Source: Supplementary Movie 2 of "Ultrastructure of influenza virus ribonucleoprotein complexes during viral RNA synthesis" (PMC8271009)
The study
The authors purify ribonucleoprotein complexes (vRNPs: viral genomic RNA, nucleoprotein and polymerase) from influenza A/Puerto Rico/8/34 (H1N1) virions, let them make RNA in a tube with an ApG primer, and image them by high-speed atomic force microscopy (HS-AFM) and cryo-EM.

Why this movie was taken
It is part of testing what kind of RNA forms the loops seen attached to some vRNPs. RNase III, an enzyme that cuts double-stranded RNA, was added to the liquid chamber during imaging (final 0.02 U/µl); a companion movie uses RNase A, which cuts single-stranded RNA. No cells and no fluorescent markers: the sample lies on mica in buffer at room temperature, and the image is surface topography, so brighter means higher. Single panel with black side borders; scan area 300 × 300 nm, 2 images per second, 76 s in total. Each image is repeated about five times in the file. The exact moment of enzyme addition is not stated; no clock or scale bar is visible in the supplied frames.

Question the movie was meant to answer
Does the vRNP-associated looped RNA change when RNase III is present, and if so, where and how?

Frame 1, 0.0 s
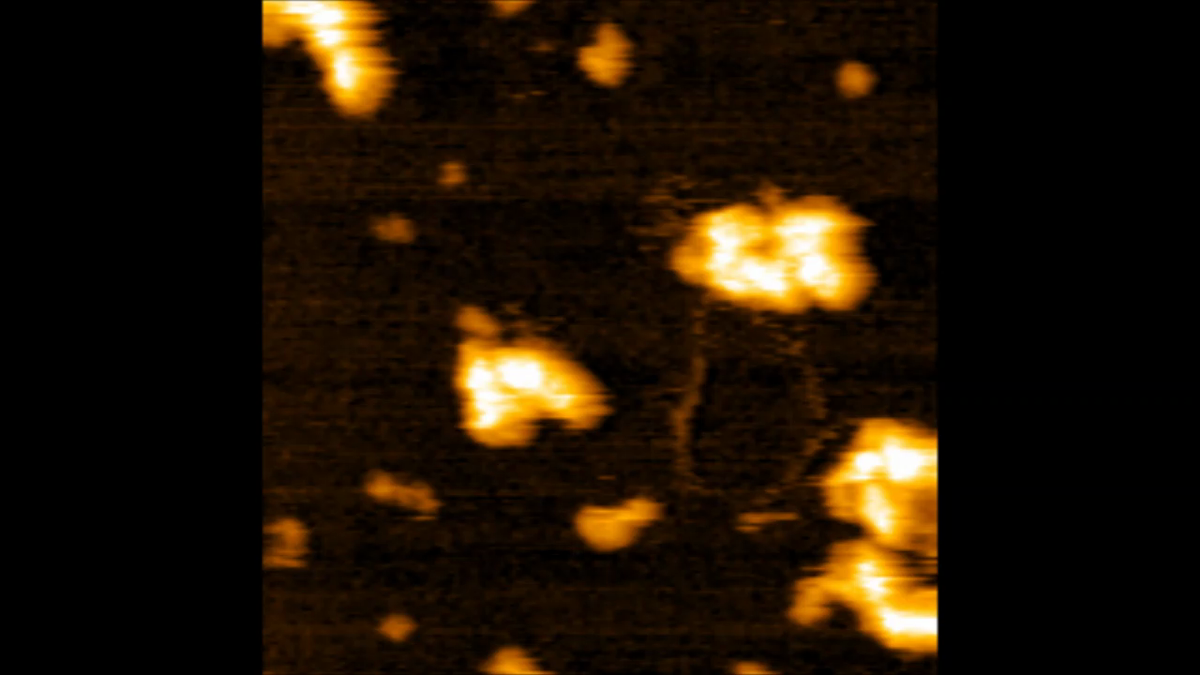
Each influenza vRNP packages one genomic RNA segment: nucleoprotein coats the RNA, which normally folds back on itself into a helical rod, and a polymerase holds the two RNA ends. Primed here with ApG, the polymerase copies this template; in infected cells, newly made RNA normally leaves as a separate strand, while nucleoprotein keeps the template covered. RNA that instead pairs with its template, or with other RNA, would become double-stranded and open to RNase III, whereas single-stranded RNA should largely resist it. The experiment asks which kind forms the loops.

At this moment the vRNPs are compact, lumpy and tall, as expected for RNA packed in nucleoprotein, though none shows a clear helix. The upper-right complex, about 90 nm long, carries a much lower, thin filament, consistent with RNA bare of nucleoprotein. One arm runs out as a fairly continuous strand; a fainter, broken arm curves back on the other side, together outlining a loop reaching some 90 nm from the complex. Its far end is too faint to show that it closes, and faint patches may be loosely held RNA rather than cuts. The smaller particles are probably free protein or vRNP fragments. Whether RNase III is already present is unknown, so this is the reference state.

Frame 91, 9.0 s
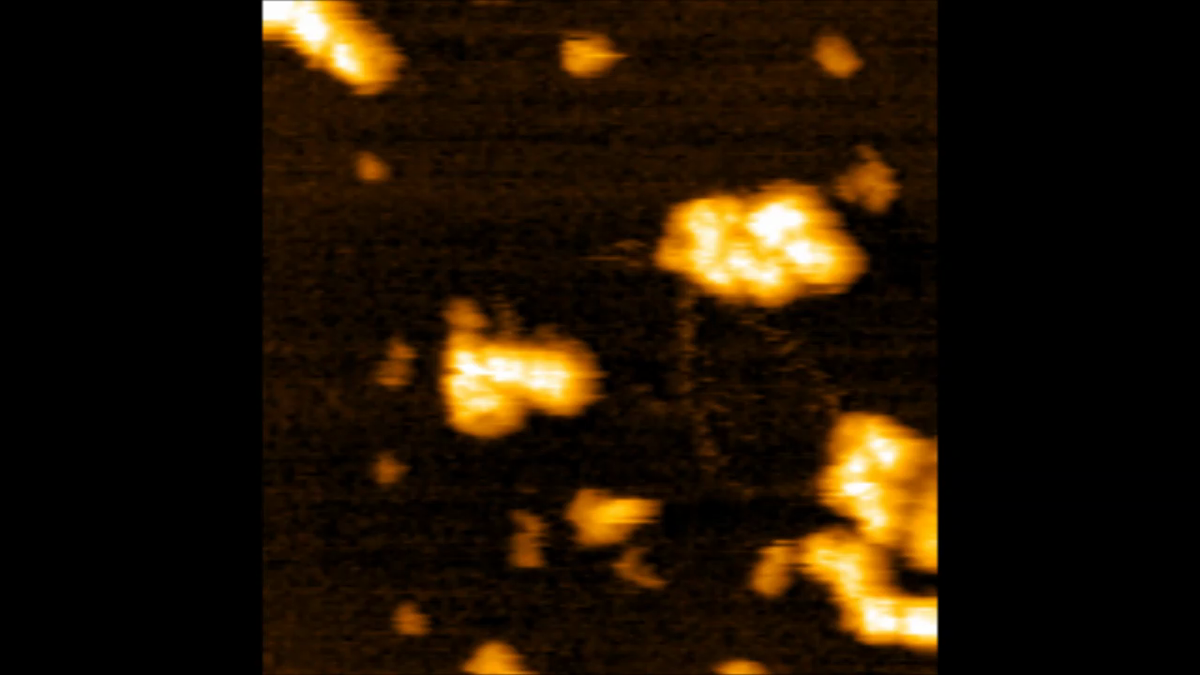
The looped RNA on the upper-right vRNP is moving and becoming harder to trace, but both arms still leave the complex at 9 s, so the loop has not been digested away. The right arm no longer curves back toward the left one; from about 1.5 s it runs straight toward the neighbouring vRNP. The left arm swings inward and is clear at 3 s, then thins to a dotted trace. RNA bare of nucleoprotein and loosely held on mica could do this by thermal motion alone, since a strand moving during the scan looks broken. A cut in the far part of the loop would also free the arms to swing, but no clear break is visible.

Small particles hop across the mica, and one sits at the left arm's tip at 3 s. It could be RNase III, free nucleoprotein or another fragment; one brief contact shows neither binding nor cutting. The vRNP bodies flex slightly but stay compact, so nucleoprotein packing holds.

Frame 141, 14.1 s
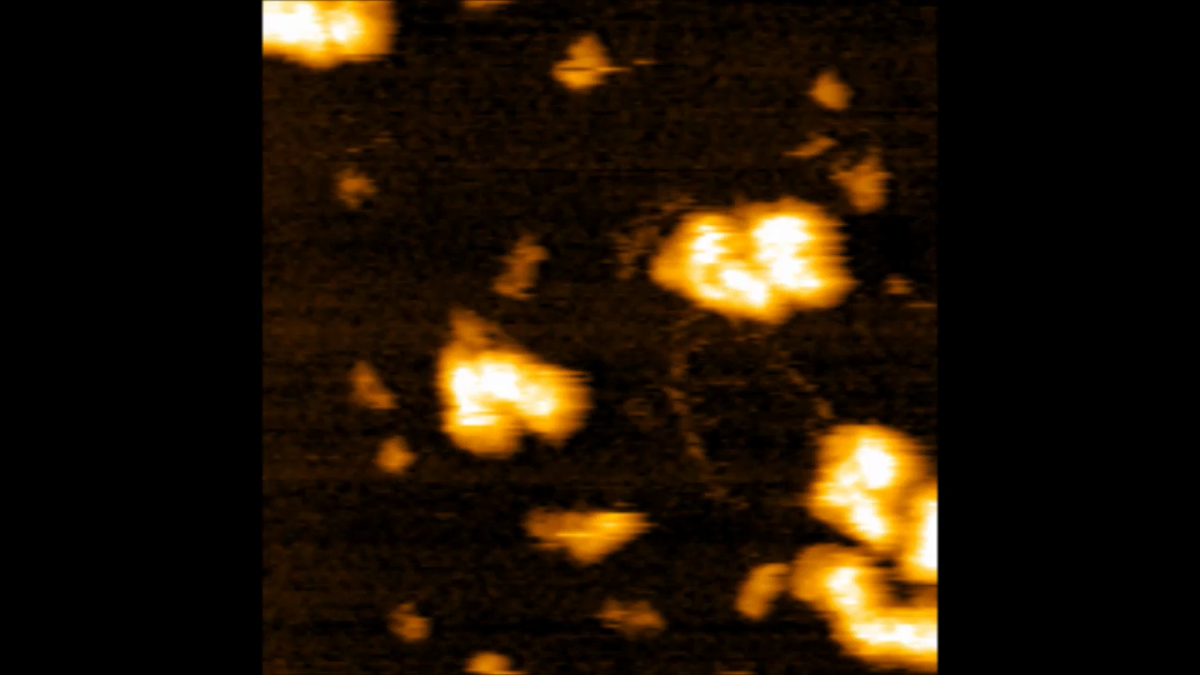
The looped RNA survives this interval, and the earlier idea that a cut had freed its arms now looks less likely. At 10.8 s the left arm turns at its far end and runs across to the neighbouring vRNP, where the right arm also arrives, so the RNA outlines a nearly complete loop. At 13.3 s a faint strand again reaches from that neighbour back toward the left arm's tip. The loop may lie against the neighbour or be held by it; contact alone does not show that they share RNA.

The left arm still extends roughly 80 nm at 14.1 s, as at 9 s, so RNase III has caused no visible shortening. The RNA blurs at 9.9 s, then becomes traceable again, which fits loosely held RNA moving on mica rather than progressive loss. Persistence could mean single-stranded RNA, or simply that the enzyme has not arrived or acted.

Faint, mobile material also fringes the complex's left end, perhaps more bare RNA.

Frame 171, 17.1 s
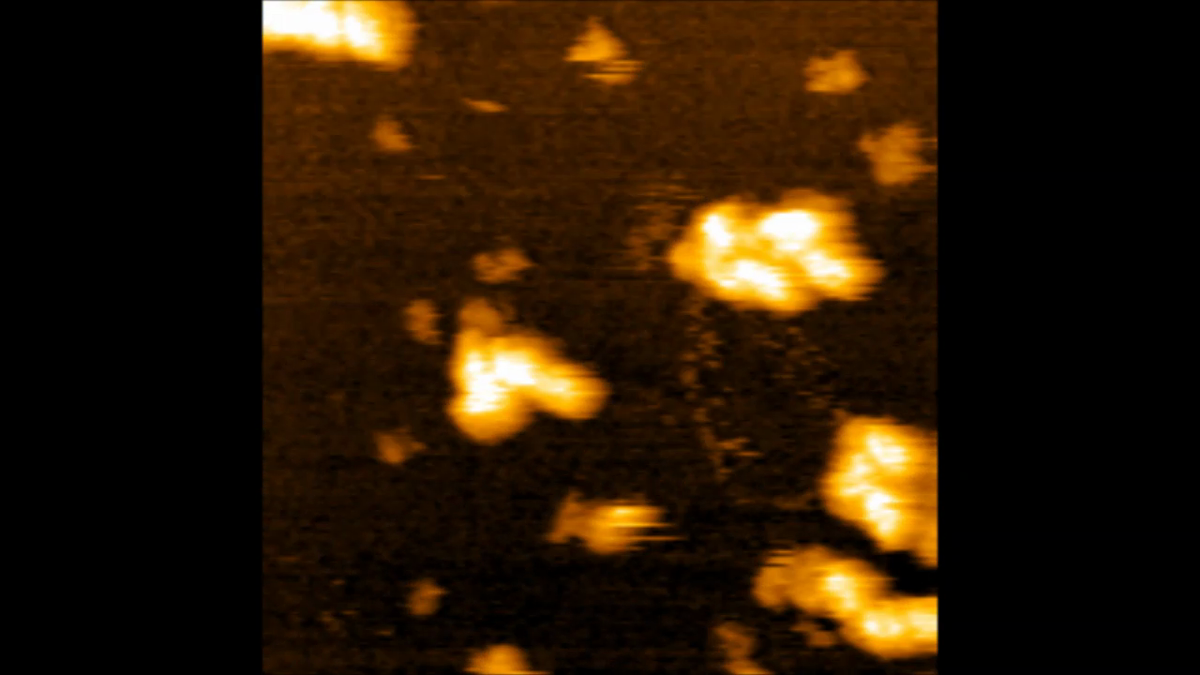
The looped RNA again stays intact along most of its course while moving faster than the scan can follow. At 16.1 s the left arm curves at its far end and runs to the neighbouring vRNP, where the right arm also arrives, so the loop is nearly complete once more, which weakens further the idea of an earlier cut. At the same time the left arm's upper half turns into two parallel rows of dots. Probably one strand is flicking between positions, though two RNA segments lying side by side would look similar. By 17.1 s both arms are dotted, but this is one image and still spans the same length, so it is not evidence of cleavage.

Small particles now visit the loop: near the right arm at 15.1 s, beside the neighbour at 15.6–16.1 s, and at the left arm's lower part at 17.1 s. They could be RNase III sampling the RNA, or free viral protein; no contact is followed by a clear break.

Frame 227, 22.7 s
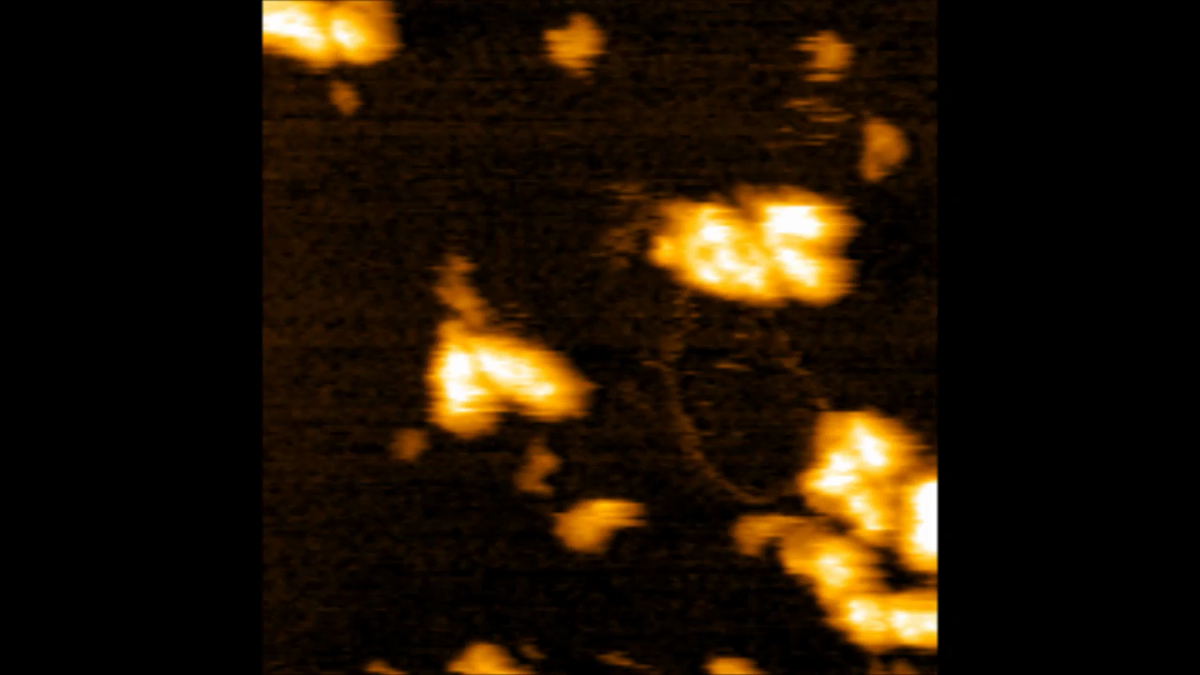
The looped RNA remains intact and is held more steadily by the end of this interval, with no sign of RNase III cleavage. The left arm's two rows of dots give way to one strand by 18.0 s, which favours a single RNA flicking between positions over two parallel segments. The far bend fades in and out until 22.7 s, when the left arm runs as a smooth curve, roughly 120 nm long, almost to the neighbouring vRNP where the right arm also arrives. Such a continuous trace makes an earlier cut in this stretch very unlikely, though the neighbour still hides any closure.

Small particles keep appearing inside the loop, including beside the left arm at 20.8 s, but the RNA there is continuous afterwards. If one is RNase III, its visit was unproductive.

The lowest vRNP's thinner end curls and straightens, probably because its nucleoprotein-RNA is less tightly packed there.

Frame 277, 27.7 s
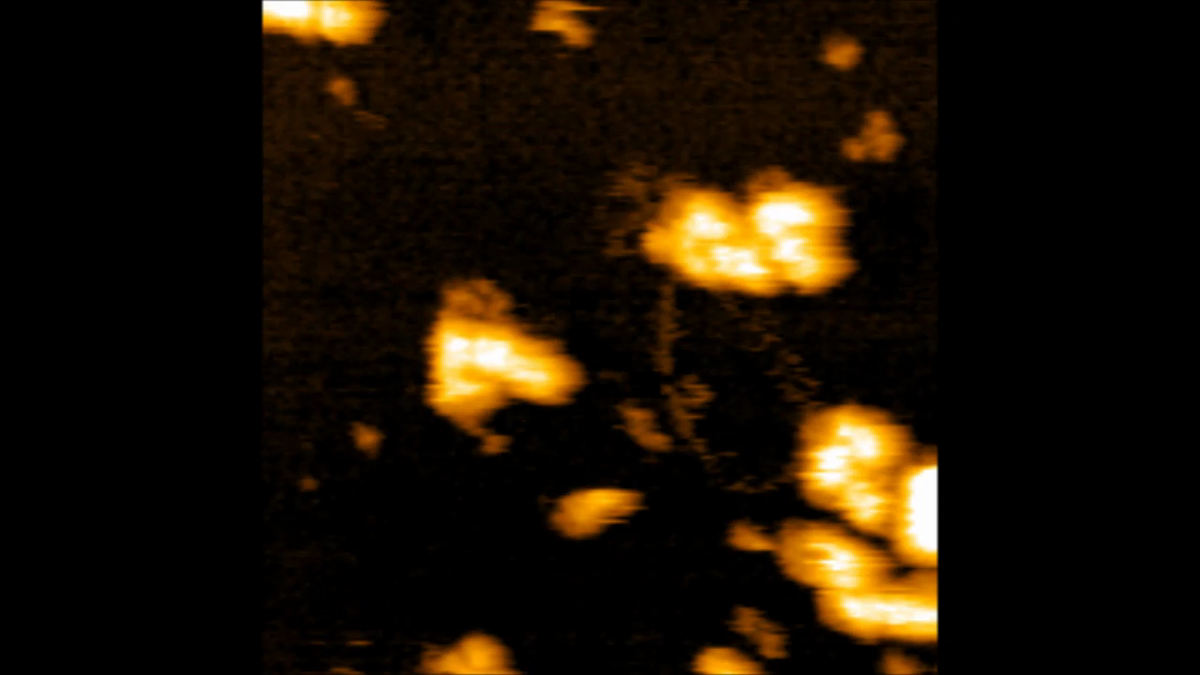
The looped RNA is moving more vigorously than at 22.7 s, yet it still shows no lasting cut. The smooth left arm straightens by 25.2 s, when a second strand hangs nearly parallel inside it, probably the right arm swung inward. At 26.0 s both arms break into scattered dots and the left one bows outward near the vRNP. RNase III cleavage could look like this for an image or two, but by 27.7 s the left arm again bends toward the neighbouring vRNP as a dotted trace and the right arm is back near its earlier path. Recovery of the outline favours loosely held RNA over severed RNA.

Small particles touch or flank the left arm at 23.5 and 27.7 s, and one lies inside the loop between 25.2 and 26.9 s. RNase III and free nucleoprotein are too similar in size to tell apart here; the latest contact's outcome is still open.

The left vRNP's thin upper tail separates, rejoins and shortens, so that end is probably loosely packed nucleoprotein-RNA.

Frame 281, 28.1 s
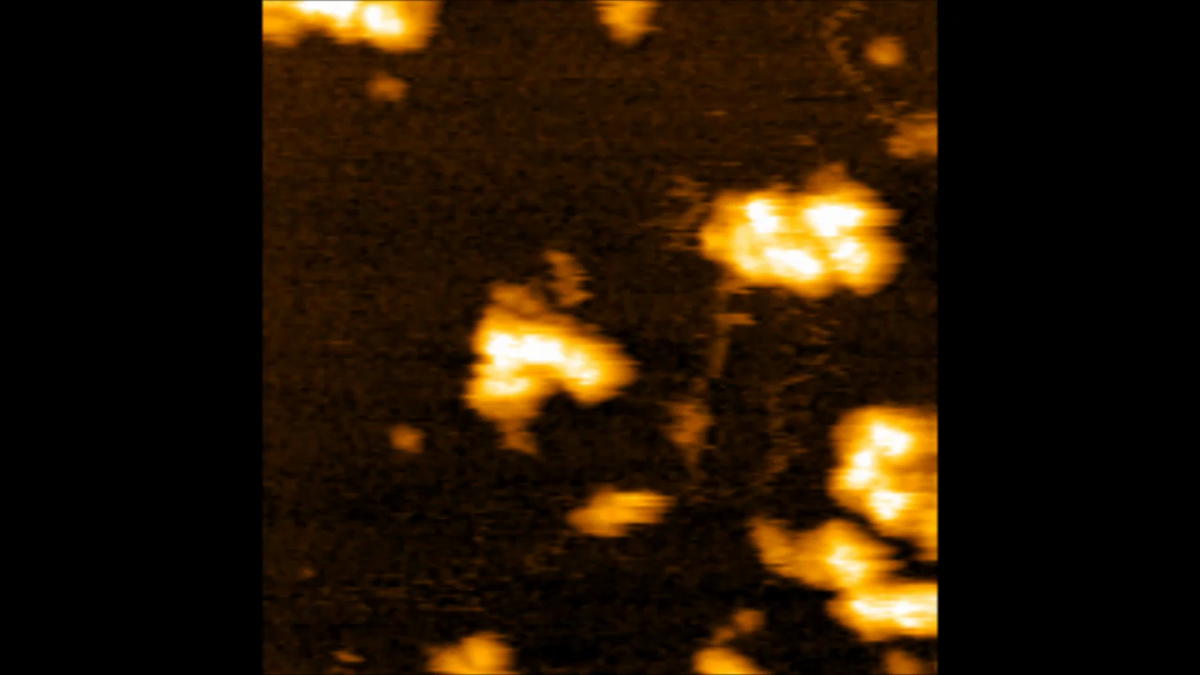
The looped RNA now pulls in rather than shortening, with its arms visible beside a small particle. The whole field has slid by up to about 25 nm, more at the top than the bottom, so only movement relative to the vRNPs counts. Measured that way, the particle that flanked the left arm at 27.7 s has barely moved, and the arm has swung onto it. The RNA is continuous above the particle and continues briefly below. The contact could be RNase III binding, free nucleoprotein landing on RNA, or overlap.

The right arm also shifts inward and no longer visibly reaches the neighbouring vRNP. Release of the loop's far end from that neighbour would explain this, as would a cut; one image cannot separate them from fast motion.

A new thin strand, about 50 nm long, appears above the complex beside small particles. It is probably bare RNA, of unknown origin. Another particle appears by the left vRNP's upper tail, having arrived or come off it.

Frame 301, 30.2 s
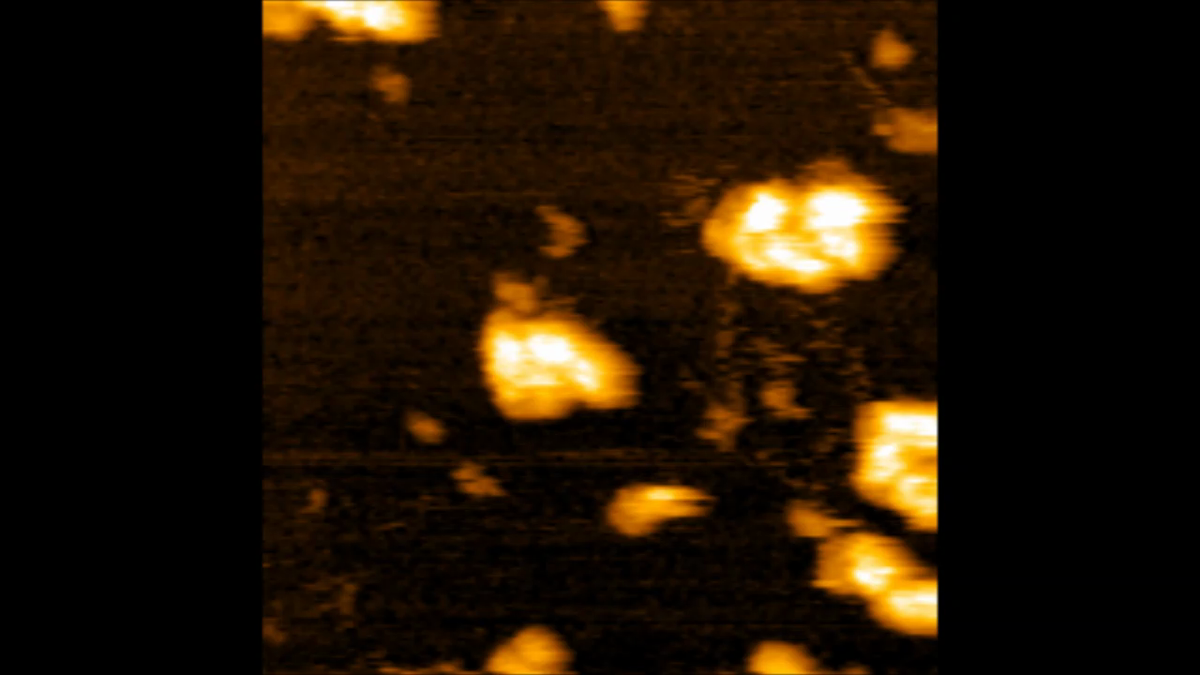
The looped RNA again reaches the neighbouring vRNP, so the inward pull at 28.1 s was movement rather than a cut. From 28.9 s the right arm meets that neighbour again, and at 29.2 s a faint strand runs from the particle on the left arm toward it, making the outline nearly complete.

The particle has stayed on the left arm for about 2 s, much longer than earlier contacts, which makes real binding more likely. Yet at 29.9 s dotted RNA still extends past it, so the contact has produced no clear cut. It could be RNase III bound without cutting, free nucleoprotein, or a mica-held particle snagging the strand. A second particle separates beside it by 29.9 s. At 30.2 s both arms are scattered dots, so cleavage there remains undecided.

The left vRNP loses its lower tail and its two lobes close together. The particle above it moves clear, while another appears below, perhaps shed nucleoprotein.

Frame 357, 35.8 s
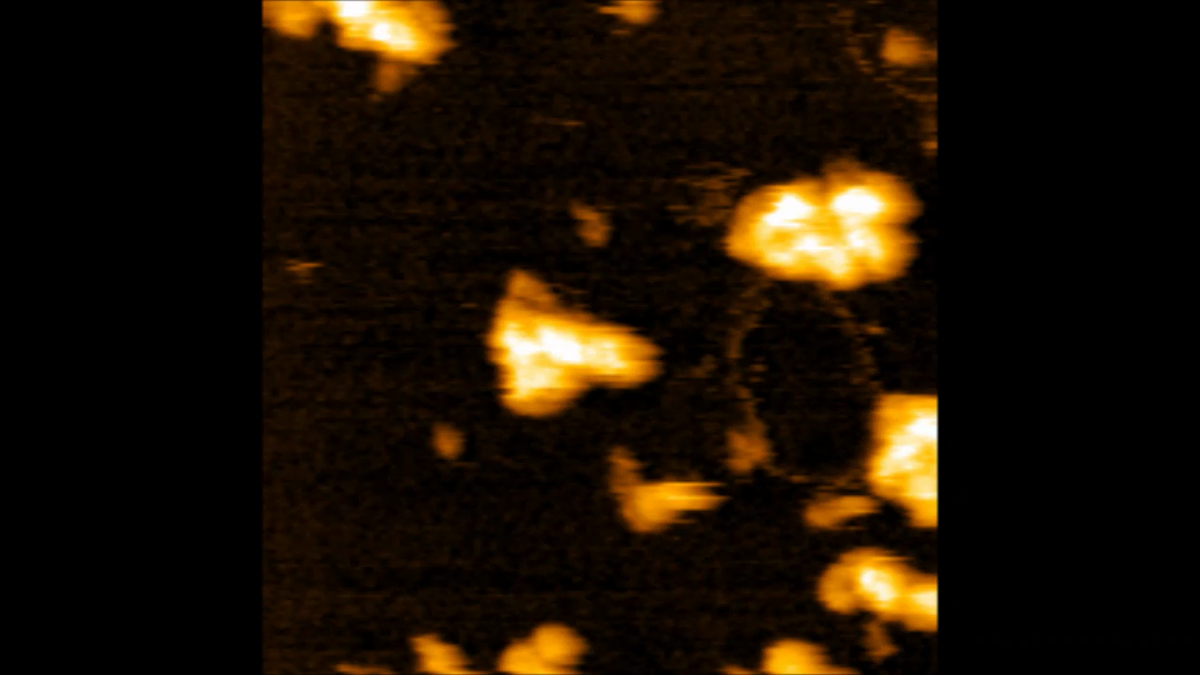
The looped RNA stays intact through a test of its longest protein contact so far: the particle on the left arm comes off and the RNA beneath is uncut. Until 32.1 s the particle stays on the arm, with dotted RNA continuing past it toward the neighbouring vRNP. At 32.6–33.1 s it sits about 15 nm to the side and the arm still runs past the vacated stretch, so the scattered dots at 30.2 s were probably motion, not cleavage. A similar particle touches the arm's lower bend at 34.9 s and sits on it at 35.8 s, suggesting reversible binding. If it is RNase III, it has bound without cutting so far; free nucleoprotein would fit equally well.

At 35.8 s both arms and the far bend form a nearly complete oval, still reaching almost 90 nm as at the start. Survival up to here does not tell which kind of RNA this is, because the enzyme may not have arrived or acted yet. In other work from the same line of study, RNA loops made by influenza vRNPs in a tube were found to be double-stranded (PMC12548412), so this loop may well be a target still waiting to be cut.

The left vRNP reopens a cleft between its lobes from 32.1 s, so its closing was reversible flexing.

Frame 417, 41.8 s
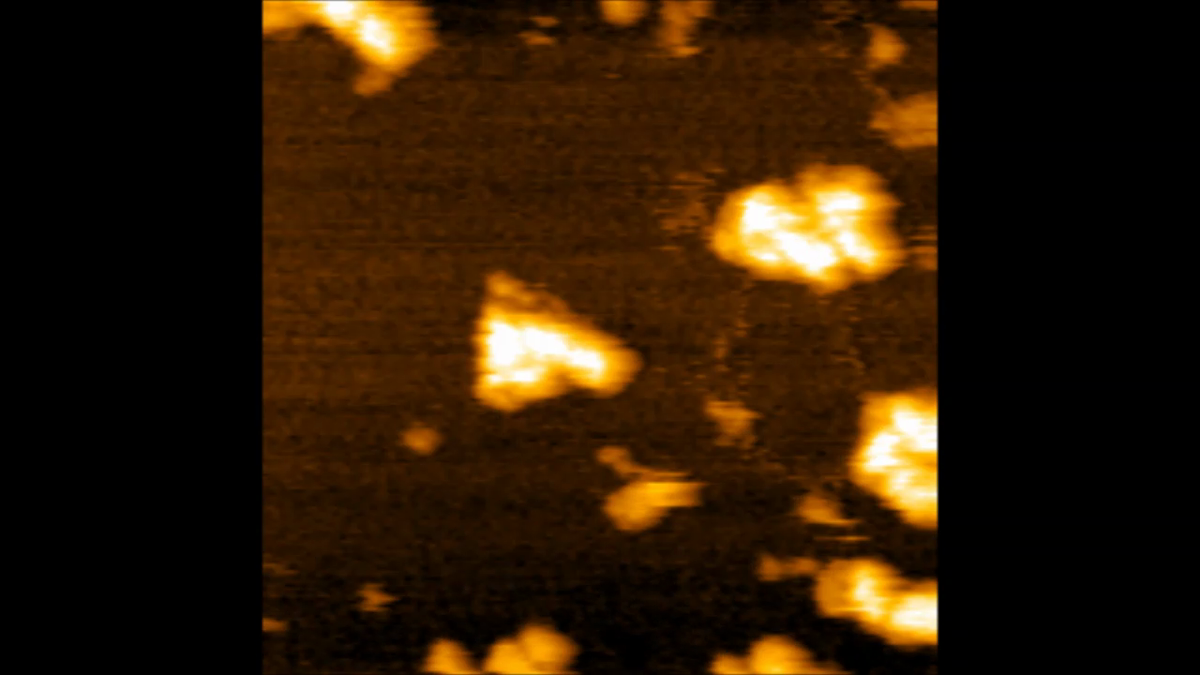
The looped RNA remains uncut while a protein-sized particle stays with it for about 7 s, now the longest contact. The left arm runs continuously past the particle at 36.8 s, and at 37.8–38.8 s the far bend reaches the neighbouring vRNP, completing the visible outline. By 40.8 s the particle sits some 15–20 nm closer to the parent complex, still against the arm, with RNA continuing beyond it. It may have slid or hopped along the strand, suggesting weak, reversible binding; RNase III and free nucleoprotein both remain possible. At 41.8 s both arms look faint and dotted, but the raised background lowers contrast, so this is not evidence of digestion.

Fringe material at the complex's left end reaches a second particle at 36.8–37.8 s, then the particle moves away, perhaps after transiently holding bare RNA.

The lowest right vRNP swings and extends a thin end that appears separate at 39.8 s but connected again afterwards, probably flexible nucleoprotein-RNA rather than a shed fragment.

